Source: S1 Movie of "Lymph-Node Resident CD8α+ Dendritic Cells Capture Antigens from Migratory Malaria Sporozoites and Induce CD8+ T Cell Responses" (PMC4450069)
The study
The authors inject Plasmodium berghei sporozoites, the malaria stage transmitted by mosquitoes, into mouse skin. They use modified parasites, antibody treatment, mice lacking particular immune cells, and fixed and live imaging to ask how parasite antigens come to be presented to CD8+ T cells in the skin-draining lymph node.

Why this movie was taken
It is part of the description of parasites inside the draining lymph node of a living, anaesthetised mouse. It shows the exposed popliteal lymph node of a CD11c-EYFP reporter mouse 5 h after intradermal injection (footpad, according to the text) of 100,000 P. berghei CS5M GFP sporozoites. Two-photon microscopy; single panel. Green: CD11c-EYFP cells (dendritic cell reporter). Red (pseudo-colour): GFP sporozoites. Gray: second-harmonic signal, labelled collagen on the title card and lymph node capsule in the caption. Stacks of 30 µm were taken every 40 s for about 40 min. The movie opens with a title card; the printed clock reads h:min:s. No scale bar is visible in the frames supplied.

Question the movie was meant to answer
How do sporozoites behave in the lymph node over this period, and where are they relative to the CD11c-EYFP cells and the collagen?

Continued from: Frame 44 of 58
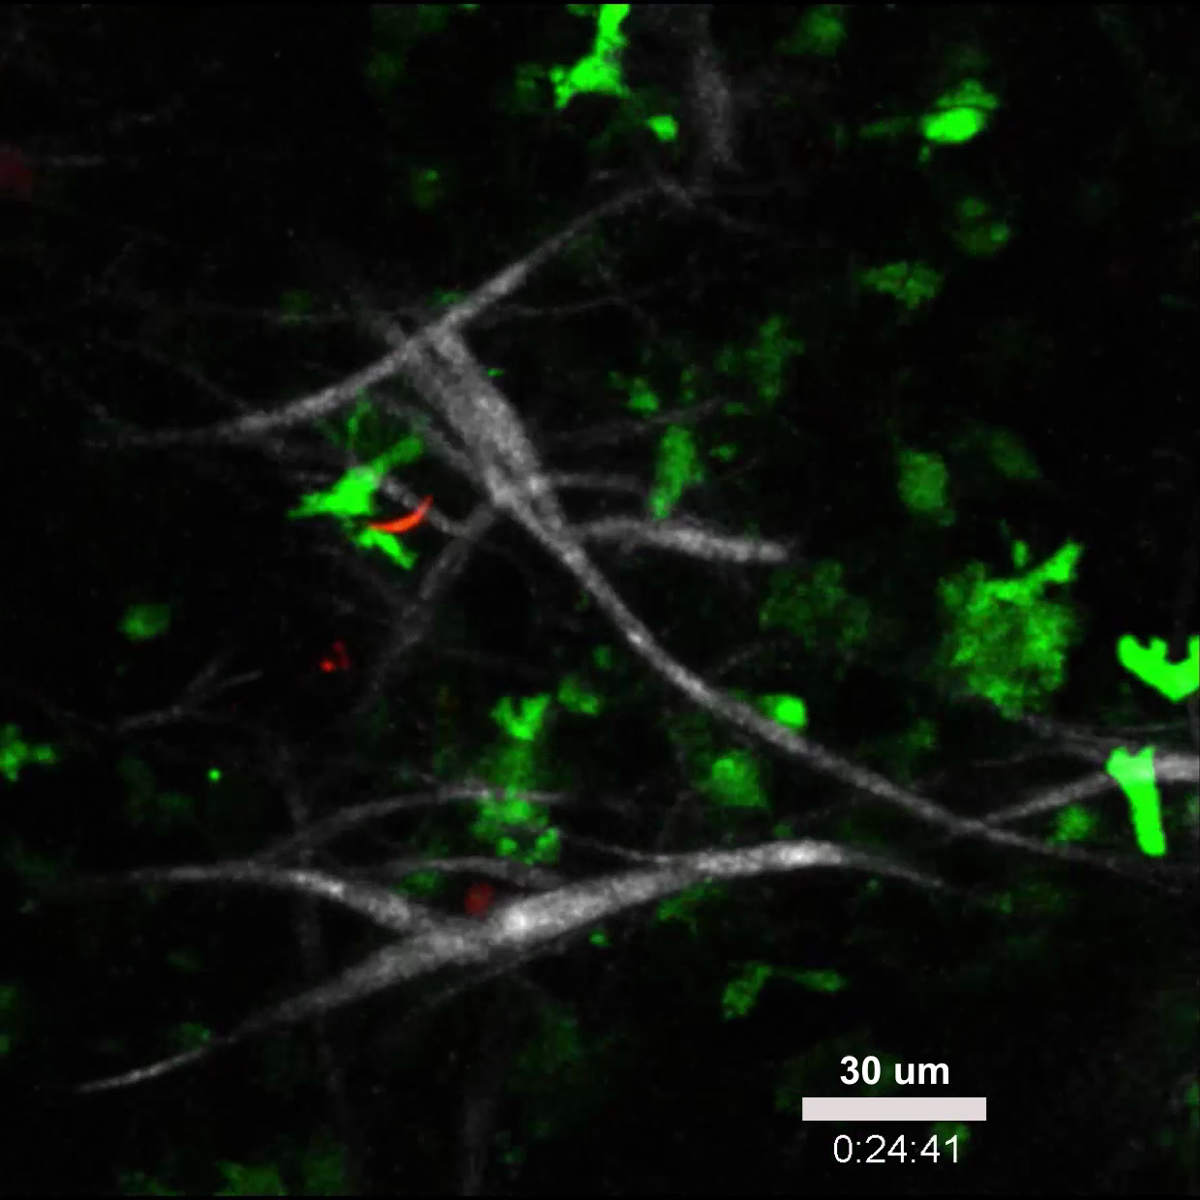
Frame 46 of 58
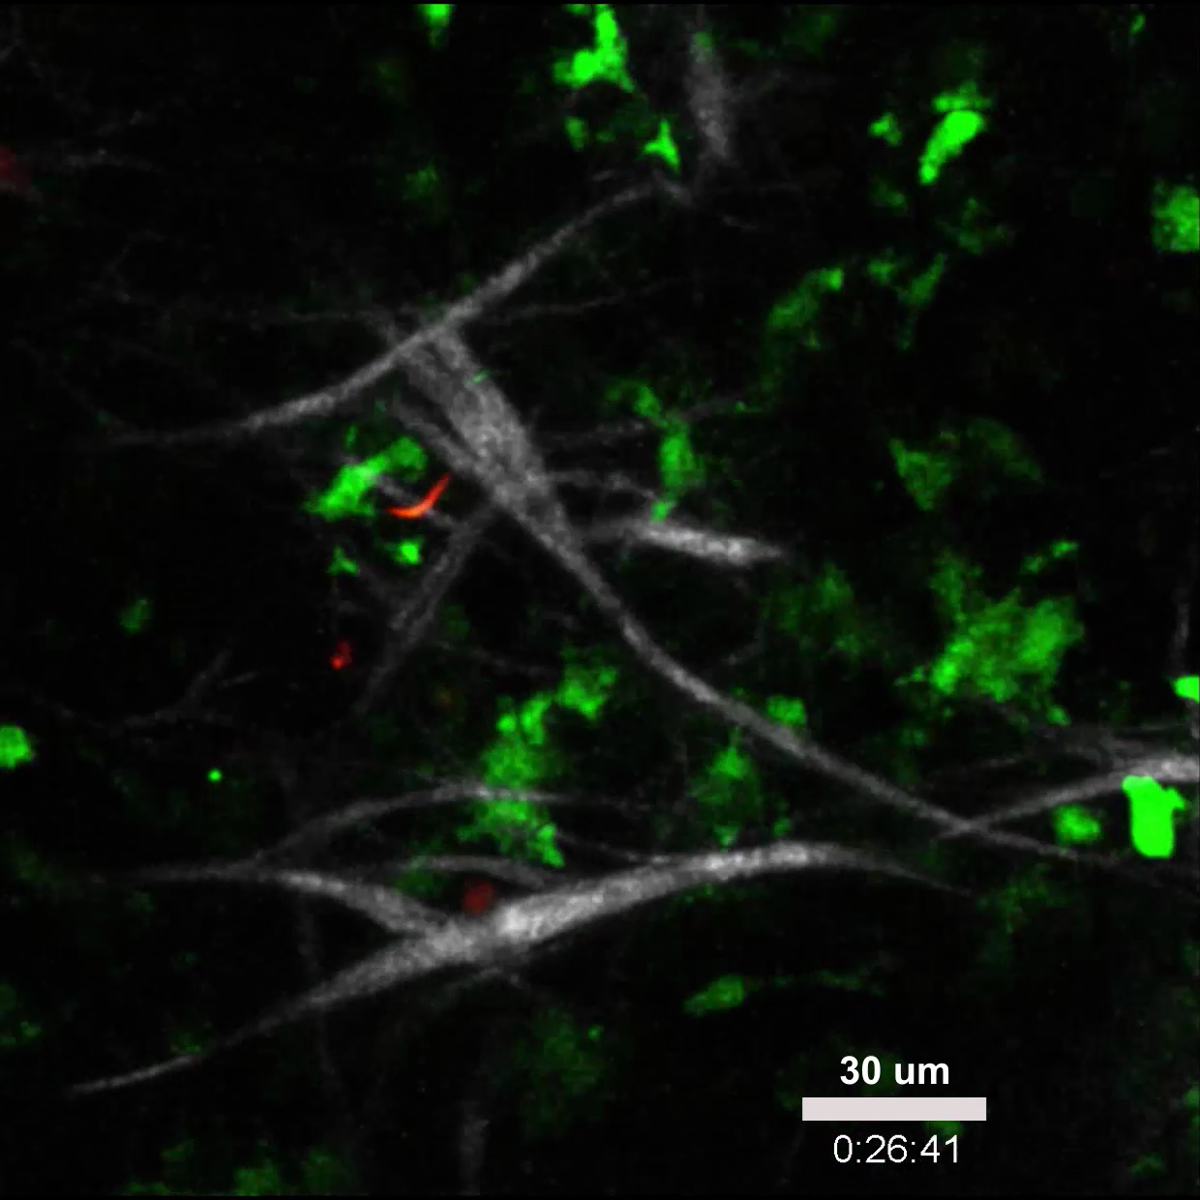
The sporozoite backs out from between the CD11c-EYFP cell's arms and slides toward the collagen bundle, partly reversing its earlier run. It hardly moves in the first 40 s, then by 26:41 its centre has shifted about 3–4 µm, mostly along its own length, while the collagen stays nearly in register. Its crescent deepens into a shallow hook, as expected of a flexible, living parasite making a short glide, though rolling or a push from a neighbour could contribute.

The EYFP signal below the parasite breaks into small separate bodies by 25:21, and the main cell body compacts, leaving a gap of a few micrometres. The flanking seen earlier was therefore probably transient probing, not the start of engulfment; the pieces may still be linked by processes too thin or dim to see.

Farther away, a large lacy EYFP cell becomes star-shaped and a bright one largely leaves the field, with no intact parasite visible beside either. The parasite-channel puncta condense slightly in place.

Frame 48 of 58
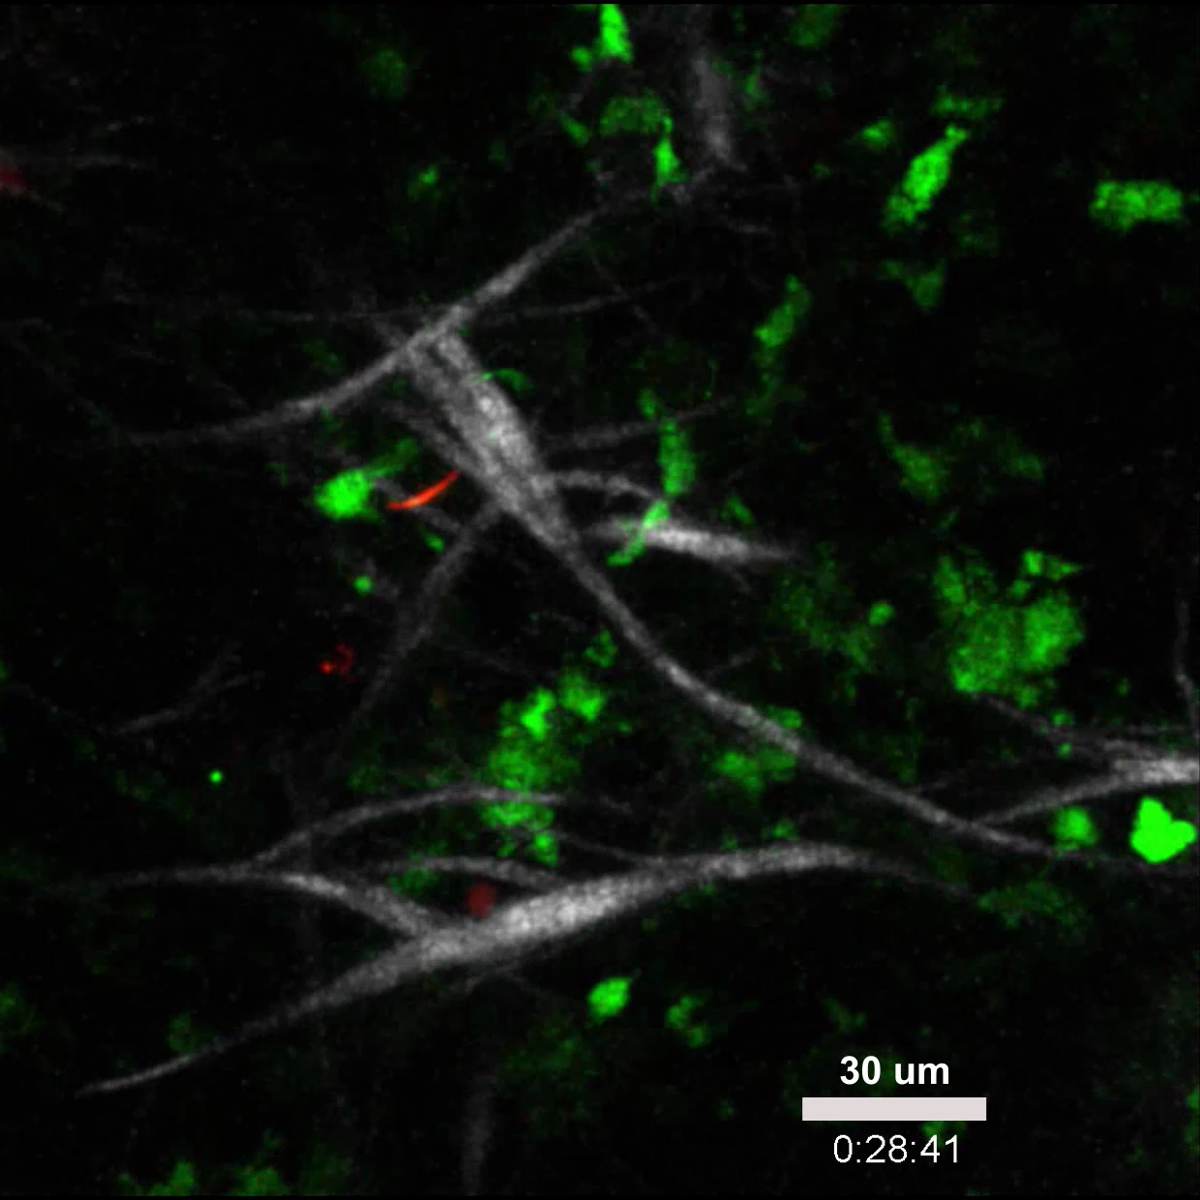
The sporozoite pauses again beside the branched CD11c-EYFP cell and flexes without travelling. It curls into a deeper crescent at 27:21, then opens into a long, nearly straight rod by 28:41, while its centre shifts only about 1–2 µm each way and ends close to where it started. This fits a living parasite held by a local adhesion or obstacle, although rolling of its curved body could look similar.

The EYFP cell again flanks it at 27:21, with bodies above and below, and then compacts into a rounded mass while the lower pieces shrink. The cell's edge ends only 1–2 µm from the parasite's tip. Contact through a thin process is possible, but this second flanking without visible engulfment again favours probing.

Elsewhere, a bright EYFP cell pushes a knobbed process across collagen and withdraws it within 80 s, and another moves several µm further into the field, so host cells remain active without an intact parasite nearby. The puncta loosen in place.

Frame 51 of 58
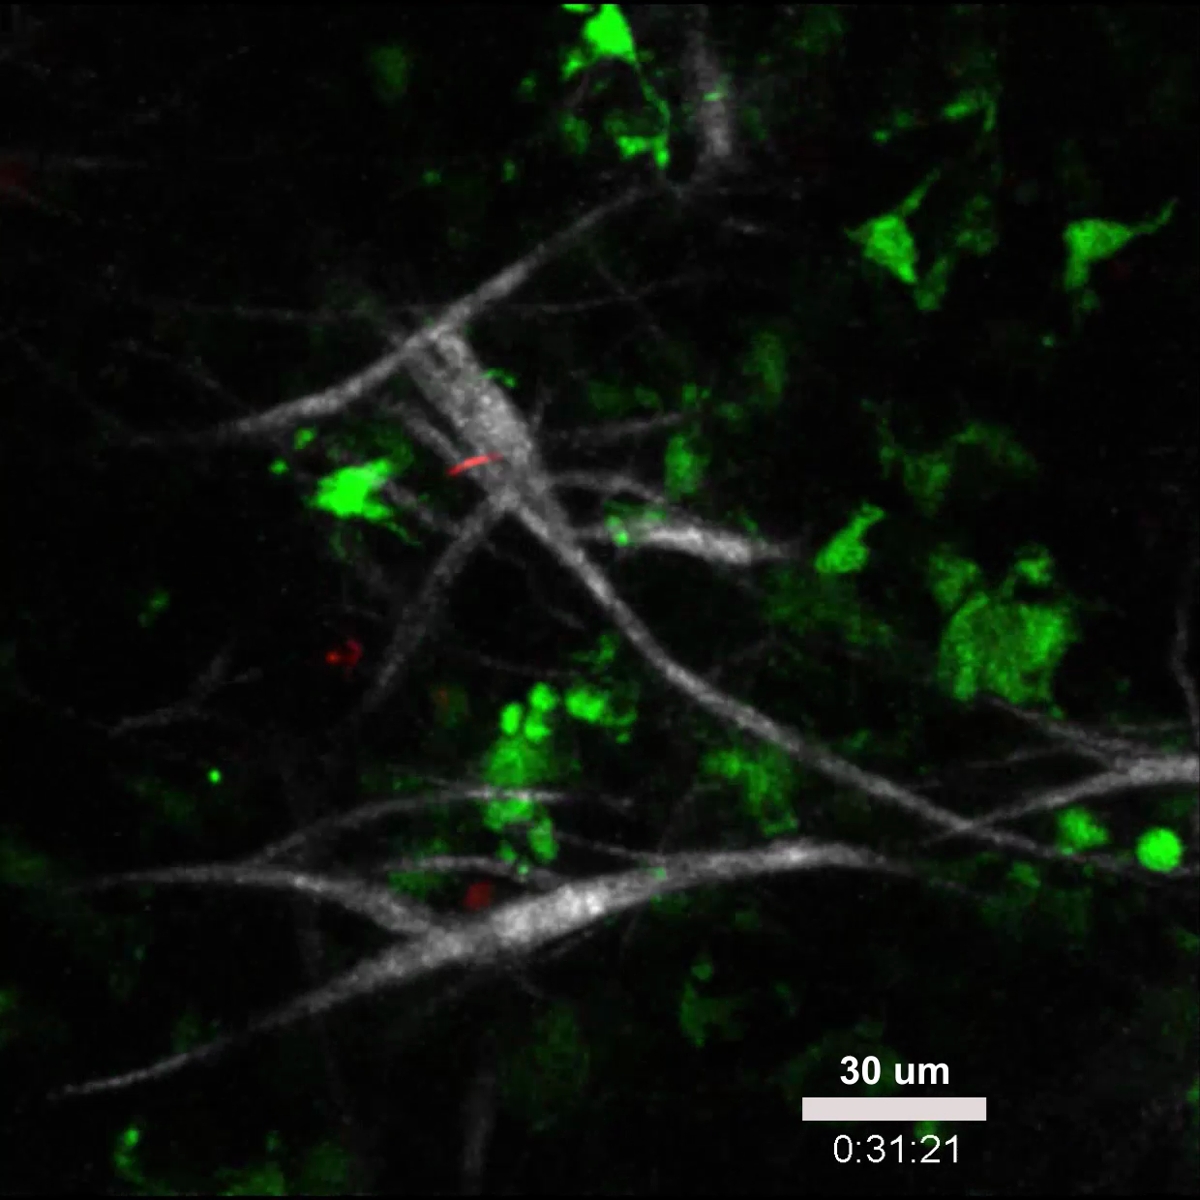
The sporozoite leaves the branched CD11c-EYFP cell and glides back to the edge of the collagen bundle, so its contact with that cell was reversible. It advances about 3 µm by 29:21, 3–4 µm by 30:41 and 3 µm more by 31:21, nearly lengthwise and while the collagen hardly moves. This steady progress fits slow forward gliding better than flexing about a fixed hold, and it returns the parasite to ground it used earlier. Its leading end now overlaps the bundle. It looks thinner, dimmer and about 9 rather than 12 µm long, probably because it is tilting or changing depth, though damage cannot be excluded.

The EYFP cell sprouts short arms but does not follow, leaving a gap of about 8 µm, which again favours probing over capture. Farther away, two EYFP cells change from compact bodies to angular ones with tapering processes, another emerges at a collagen strand's tip, and a bright one rounds up, all without an intact parasite nearby. The parasite-channel puncta stay put.

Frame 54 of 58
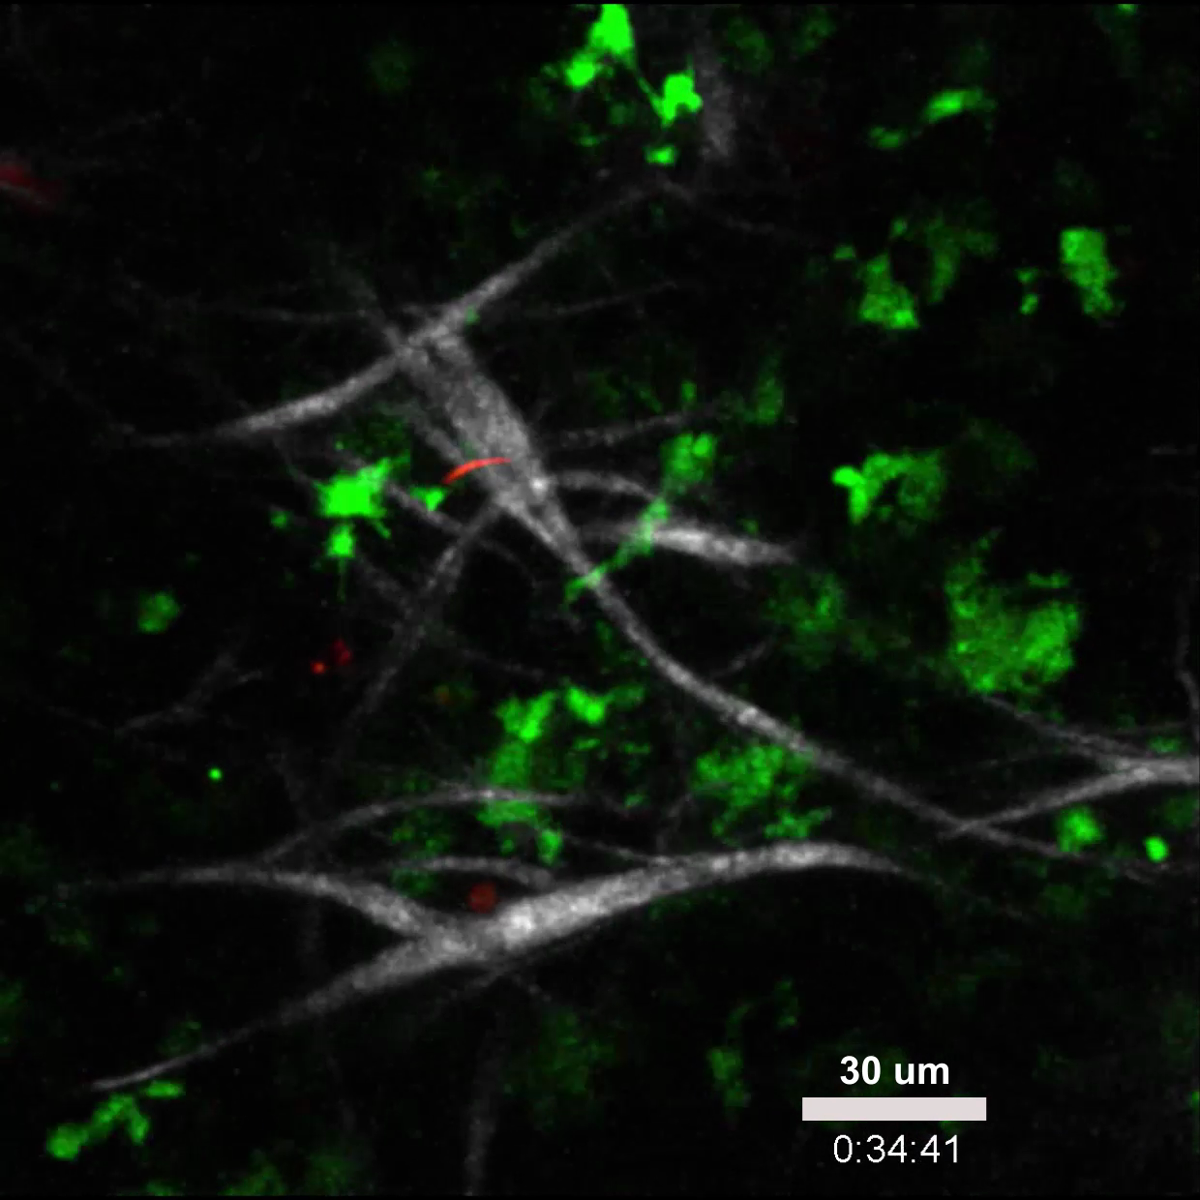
The sporozoite lingers at the edge of the collagen bundle, so its glide away from the CD11c-EYFP cell gives way to local rocking. It edges about 2 µm farther over the bundle by 32:41, looking shorter and fainter still, slips back about 3 µm and tilts by 33:21, then rocks forward, finishing within about 1 µm of its start. It also regains brightness and a full crescent of about 12 µm, so the dimming and shortening came from tilt or depth, and damage now looks unlikely. Local adhesion or obstruction could cause the stop.

The branched EYFP cell keeps its body several micrometres away but spreads into lacy arms, one of which ends within 1 µm of the parasite's near end at 33:21. By 34:41 a separate-looking bright piece lies about 1 µm from that end, probably the swollen tip of a thin process. Brief touching is possible at both times, but uptake is not shown.

Beyond the bundle, another EYFP cell pushes an arm more than 10 µm across collagen in the last 80 s, ending over 20 µm from the parasite, which again suits general probing. The puncta separate slightly but stay put. At the field's edge, a dim, diffuse parasite-channel signal now reaches about 9 µm into view between collagen strands, having shown only 3–4 µm at 31:21. It could be a moving phagocyte carrying parasite material, or simply an autofluorescent cell.

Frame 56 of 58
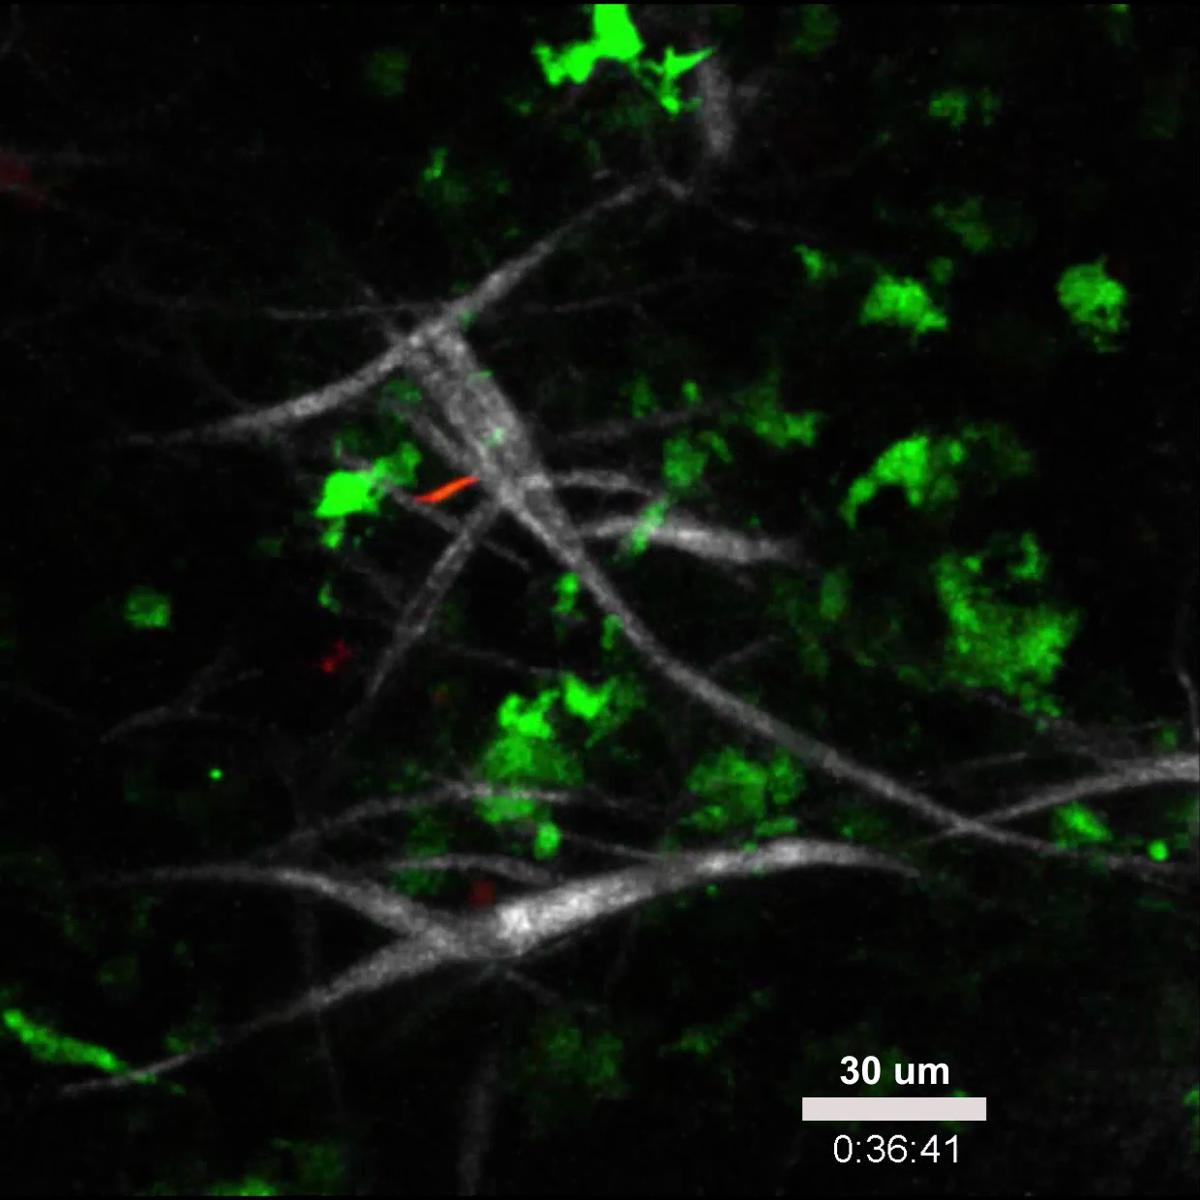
The sporozoite backs off the collagen bundle toward the branched CD11c-EYFP cell again, so its last stop was temporary and its travel remains back-and-forth. It shifts only about 1 µm by 35:21, then about 5 µm, mostly lengthwise, by 36:41, while the collagen moves much less. Its crescent becomes a brighter, slightly S-shaped rod of about the same length. Release and remaking of adhesions by a living, flexible parasite would fit, though rolling could alter the outline and an unlabelled neighbour could contribute to the movement.

EYFP-channel signal meets the parasite's near end and overlaps its middle at 35:21, but those patches are gone by 36:41 as the branched cell compacts a few micrometres away. Brief contact is possible; overlap in depth or GFP bleed-through could look the same, and the intact parasite's movement argues against engulfment.

Beyond the bundle, the long EYFP arm thins and shortens, another cell swings a process downward and then tapers it, and a lacy cell compacts, all consistent with local probing. The puncta cluster in place and their brightest spot fades. The diffuse parasite-channel signal at the field's edge spreads to about 13 µm into view at 35:21 and draws back to about 7 µm by 36:41, so it behaves more like part of a moving cell than like fixed debris.

